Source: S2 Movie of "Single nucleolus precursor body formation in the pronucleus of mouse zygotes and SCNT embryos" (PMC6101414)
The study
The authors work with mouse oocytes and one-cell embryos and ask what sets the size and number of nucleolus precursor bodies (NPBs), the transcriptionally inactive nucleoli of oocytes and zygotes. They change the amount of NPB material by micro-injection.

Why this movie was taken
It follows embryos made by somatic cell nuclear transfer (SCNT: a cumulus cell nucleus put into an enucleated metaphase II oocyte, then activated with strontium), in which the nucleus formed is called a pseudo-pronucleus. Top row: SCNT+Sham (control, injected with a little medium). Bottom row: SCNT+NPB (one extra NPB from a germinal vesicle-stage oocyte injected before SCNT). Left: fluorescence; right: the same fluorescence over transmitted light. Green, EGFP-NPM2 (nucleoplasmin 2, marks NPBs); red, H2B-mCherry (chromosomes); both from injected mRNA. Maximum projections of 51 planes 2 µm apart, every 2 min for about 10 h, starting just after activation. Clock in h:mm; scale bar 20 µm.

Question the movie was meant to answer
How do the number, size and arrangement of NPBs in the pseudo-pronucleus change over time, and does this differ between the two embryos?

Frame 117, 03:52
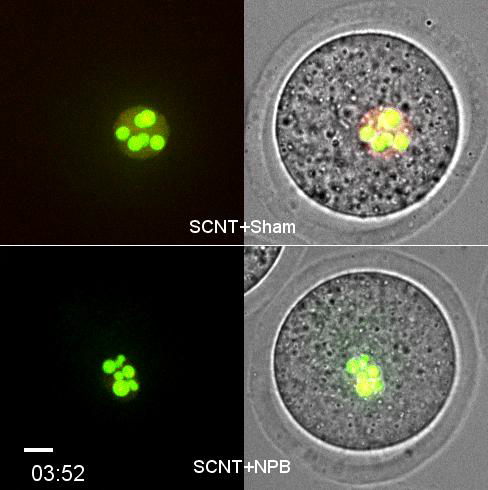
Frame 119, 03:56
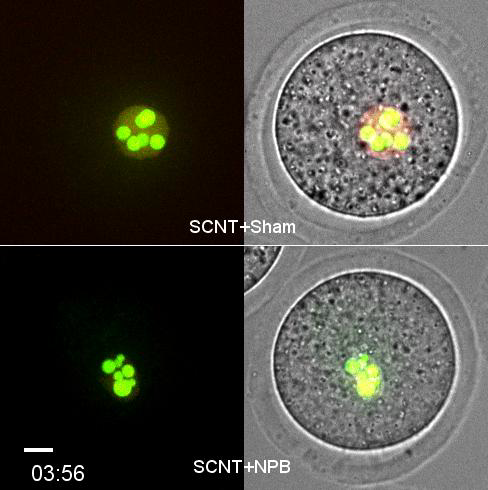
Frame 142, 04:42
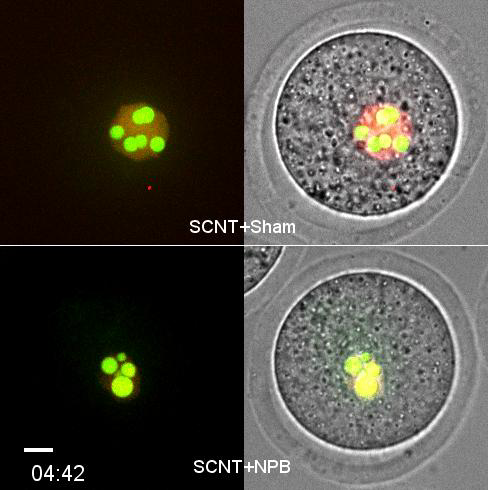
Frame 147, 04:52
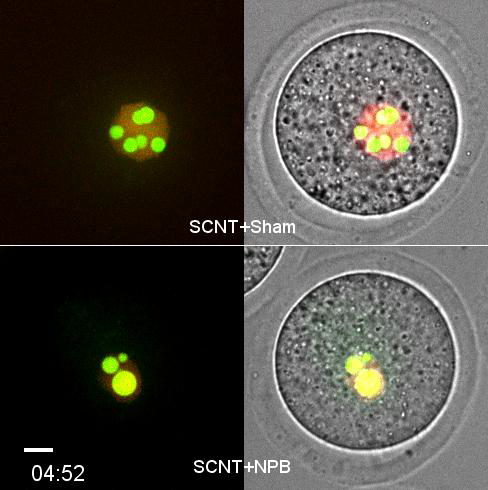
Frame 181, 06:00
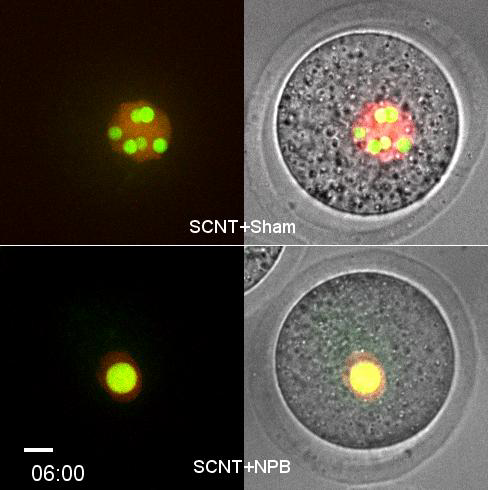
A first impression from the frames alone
Very fast rounding of very large NPBs, but long and variable waits before fusion. Frames show separate bodies becoming one round body within about two to four minutes (03:46-03:48, 04:48-04:52, 05:30-05:32), even when the product is the largest body in the cell. Other neighbours sit close together for a long time first: a small body near the upper NPB remains until 05:18, and a bump on the largest NPB persists from 03:54 to 04:22. Inference: rounding is fast once an opening forms, and the slow step is contact or removal of a barrier. Rounding time normally grows with droplet size and with viscosity over surface tension, so NPBs would be unusually fluid, or have unusually high surface tension, compared with human somatic nucleoli that take hours to round. This is notable for bodies described from fixed material as dense and compact. Lack of rDNA transcription and of tethered rDNA could explain it.

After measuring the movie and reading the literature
Embryo nucleoli merge and round within minutes
In one cloned and one fertilised mouse embryo, inactive nucleoli several micrometres wide merged into round bodies within one or two two-minute frames, while the long wait before merging may be partly a wait to touch, which these flattened images cannot prove.

What could not be tested comes first. There are no separate planes, no frames inside a merger and no perturbation. So neither true contact nor the cause of fast rounding can be shown here.

Fast rounding is seen. In the one SCNT+NPB embryo, 5 of 6 mergers give a round body in the first two-minute frame (aspect ratio 1.01-1.03); the sixth is 1.13 in an out-of-focus frame and 1.04 in the next. The last begins from a two-body outline of 2.05. In five volume checks, the merged body equals its parents to within 16%, though 4 of 5 come out 5-16% too large. In the ICSI movie, 2 of 2 pronuclei do the same, five bodies becoming one in a single frame in the male.

The long waits are less certain. In green, 3 of 3 pairs with a resolvable gap were still apart and reached 0.1-0.5 px just before merging. This favours a wait to touch. But red fits do not reproduce those gaps, and failed for one pair. Green is saturated, so I measured unsaturated red edges on the outer sides: for one pair the two radii grew by 1.2 px in sum while their centres stayed the same distance apart. Growth is therefore real; the moment of contact is not fixed to better than 1-2 px. At least three other pairs overlap in projection for about 22-28 min before merging, and two Sham pairs for hours without merging. Those fit either a barrier after contact or separation in depth.

As an inference from one merger, exponential rounding in under 120 s gives a relaxation time below about 34-60 s. The printed bar implies a 130 um oocyte, so I scaled to 75 um: viscosity over tension is then at most 4-7 s/um. Xenopus oocyte nucleolar granular component gives 22-30 s/um or more, and RNase-treated fibrillar component about 1; human nucleoli take hours. The reader's contrast with human cells holds, but amphibian oocyte nucleoli also round within a minute, so the speed is not unique. Lack of rDNA transcription or tethering is plausible and untested; nucleoplasm may matter as much.

The paper says that NPBs fuse and are liquid-like. All its figures and S1 Fig were opened; Fig 3B shows sparse stills and no kinetics. PMC12146704 is the nearest known result. What remains new is an upper bound for mouse NPBs in a living embryo: a new case of known droplet behaviour, of modest interest. Fast single-plane imaging with 3D gaps measured beforehand would settle both parts.

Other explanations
1. Occlusion in projection: the fitted volumes, the permanent round product and repeat in 2 pronuclei argue against. Probability 0.03.

2. Barrier after contact (chromatin shell or other), the reader's alternative. For: at least 3 pairs in SCNT+NPB overlap in projection for about 22-28 min before merging; two Sham pairs overlap from 5 to 10 h without merging; red edges give near-zero or negative gaps for many frames. Against: green gaps near zero only in the final frame or two in 3 of 3 resolvable pairs; projected overlap hides depth. Probability that it matters for at least some pairs 0.5.

3. Ostwald ripening: against, bodies grow until they vanish. Probability 0.02 for these events.

4. Jolt from focus or stage jump: 1 of 6 mergers (frame 146) coincides with a strong focus jump; other jumps (NPB frames 8, 181, 192) have no listed merger. Probability 0.05 as general cause.

5. Nuclear squeezing: nuclear outline 1.34 to 1.25 only at 166->167, not before; looks like a consequence, tested for one event. Probability 0.1.

6. Brightness bloom mimics gap closure: saturated green can widen edges. Unsaturated red radii grow too, +1.2 px in sum for one pair, so bloom is not the whole cause there; it may add to absolute values. Probability that it explains most of the closure 0.2.

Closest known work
Nearest: PMC12146704 (opened): Xenopus oocyte nucleoli; granular component 22-30 (to 130) s/um, plug rounds in under 60 s, RNase speeds DFC fusion to about 1 s/um. Same physics and minute scale; differs in species, active nucleoli, isolated nuclei, real kinetics. Left as new: an upper bound for mouse NPBs in living embryos.

- PMC6101414 (source, opened): same movies, fusion and liquid-like nature stated, in vitro NPB fusion cited (its ref 7, not opened). No kinetics.
- PMC6879204 (opened): human nucleoli take hours to round; gamma about 1e-6 N/m, eta about 1e3 Pa s, nucleoplasm sets the time.
- PMC8613291 (opened): simulation; chromatin makes a barrier to nucleolar coalescence. Supports the barrier rival.
- PMC11065130 (opened passages): review; NPBs liquid-like, isolated ones fuse on contact. No timing seen.
- PMC12091869, PMC10380668 (opened passages): no NPB fusion timing in passages returned.
- PMC9853468 (opened, keyword search): human NPB migration; no match for fusion terms.
- PMC6452643: not available.

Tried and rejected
- Global threshold segmentation: neighbours join through blur.
- Red-only bump in frame 146 as a caught intermediate: frame out of focus, bright H2B patch there in frame 145.
- Red-channel disc gaps: did not confirm the green gaps and failed for the last pair, reported as evidence against precise contact timing.
- ICSI gap traces: disc fit failed, only 3 seeds and growing overlaps.
- Contact times of overlapping and Sham pairs: depth hidden.
- Printed 20 um bar: inconsistent with oocyte size.
- Fixed-threshold aspect ratio at frame 300: fails as green dims.

